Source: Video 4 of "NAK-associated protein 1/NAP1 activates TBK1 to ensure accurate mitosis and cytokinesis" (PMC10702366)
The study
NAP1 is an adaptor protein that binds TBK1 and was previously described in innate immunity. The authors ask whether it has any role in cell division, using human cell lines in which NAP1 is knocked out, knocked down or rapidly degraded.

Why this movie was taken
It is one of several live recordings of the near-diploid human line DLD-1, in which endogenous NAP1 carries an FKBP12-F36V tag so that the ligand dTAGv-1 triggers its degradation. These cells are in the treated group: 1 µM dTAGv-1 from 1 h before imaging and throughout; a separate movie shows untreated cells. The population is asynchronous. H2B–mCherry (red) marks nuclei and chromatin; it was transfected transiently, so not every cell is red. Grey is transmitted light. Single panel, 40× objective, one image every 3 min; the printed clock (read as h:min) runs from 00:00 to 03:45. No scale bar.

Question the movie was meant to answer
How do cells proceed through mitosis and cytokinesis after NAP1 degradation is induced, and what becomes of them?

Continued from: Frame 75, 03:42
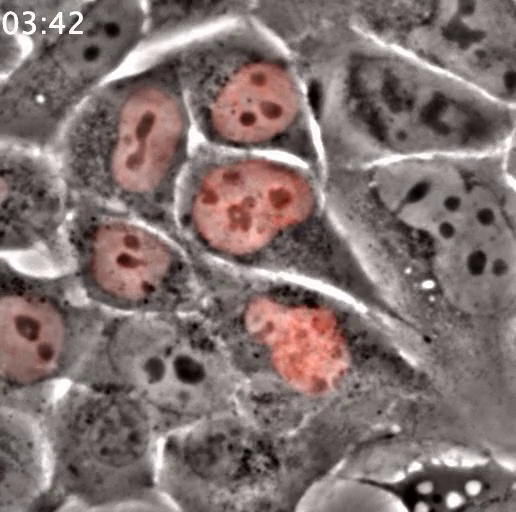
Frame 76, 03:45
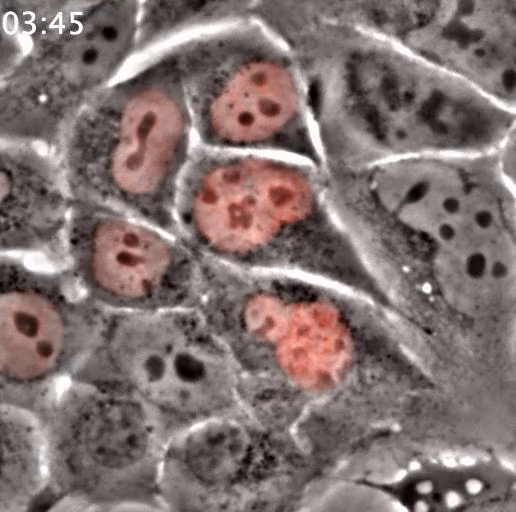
The labelled cell ends the movie in early interphase with its two unequal nuclei still in one shared cytoplasm, so its failed cytokinesis has lasted about 45 minutes without a border re-forming between them. The notch between the nuclei is a little sharper, leaving a narrower join. This makes two touching nuclei, or lobes linked by a chromatin bridge, likelier than full fusion. A border below the larger nucleus now stands out more, but it reaches that nucleus from outside rather than passing between the two, so it is probably a contact with an adjacent cell.

The unlabelled daughters each keep one round, speckled nucleus, supporting their separation. The treated cells therefore show one slow, unequal division that probably ended binucleate and one apparently successful division. That fits a partly penetrant effect of NAP1 loss, but two divisions cannot establish cause, and longer-term fate lies beyond this recording.

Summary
To divide, a cell must biorient its chromosomes, satisfy the spindle checkpoint, segregate the sisters, constrict an actomyosin ring and keep that furrow closed until abscission. One H2B–mCherry cell did this slowly and imperfectly. It was condensing by about 00:21, and its nuclear envelope broke down around 00:33. Most chromosomes formed a ragged plate by 01:18, but a small cluster lagged near the presumed pole. The cell rounded fully by 01:33 and stayed before anaphase, probably checkpoint-restrained. It lost its round shape at about 01:54, and its chromatin was drawn out and parted into two unequal bodies by 02:18, the smaller with only about a fifth of the larger's H2B–mCherry signal. A furrow seemed to separate them at 02:42, but the border was gone by 03:00, leaving two touching nuclei in apparently shared cytoplasm to the end. A larger unlabelled cell lost its nuclear outline by 01:45, aligned its chromosomes by about 02:06, entered anaphase by 02:30, furrowed by 02:33, and formed two apparently mononucleate cells by 03:45. The other clearly visible cells stayed in interphase.

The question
The movie answers this partly. After dTAGv-1, a cell can show slow alignment (01:12–01:24), roughly 80 minutes from envelope breakdown to loss of mitotic shape (00:33–01:54), unequal chromatin partition (02:12–02:21) and probable furrow regression (02:42–03:09), ending binucleate at 03:45. The unlabelled treated cell took about 45 minutes from envelope breakdown to anaphase and apparently completed cytokinesis, so failure is not universal. In the study's untreated movie, one cell went from breakdown to sister separation in about 27 minutes, formed a plate within about 15, and gave daughters with nearly equal H2B–mCherry. The contrast fits a mitotic and cytokinetic defect after NAP1 degradation. TBK1 inhibition in other cell lines likewise blocks progress beyond metaphase and yields multinucleate cells (PMC4682058). Neither division here ended in evident death. The binucleate reading rests on transmitted-light borders, and the labelled anaphase was never clearly resolved. Two treated divisions and one control, without NAP1 levels, cannot show that NAP1 loss was the cause. Later fate is not recorded.

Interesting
1. The cytokinetic failure may begin with chromatin. A stretched arm linked the separating masses (02:09–02:15), and the unequal nuclei later came together. A residual strand could have been hidden by glare in the gap. In DLD-1 cells with defective Aurora B signalling, chromatin bridges go with binucleate outcomes (PMC5192180), so trapped chromatin could make cytokinesis failure secondary to missegregation. Confidence: moderate for a bridge, low for causality. Test: image membrane, H2B and anillin in 3D, and stain for LAP2β/BAF and PICH bridges.

2. One unlabelled neighbour already has a strongly lobed or double nucleus at 00:00, an hour into treatment, and keeps it throughout. Some abnormal nuclei may therefore predate degradation. Confidence: fairly high for the shape, low for its origin. Test: follow cells from before dTAGv-1 and count such nuclei in untreated cells.

3. The labelled cell seemed to bulge a large, smooth protrusion just before losing its round shape (01:51–02:00). It may be a bleb from uneven cortical tension, possibly linked to an off-centre furrow. Confidence: low to moderate, because its attachment was hidden. Test: image myosin II, ezrin and a membrane marker with and without NAP1.

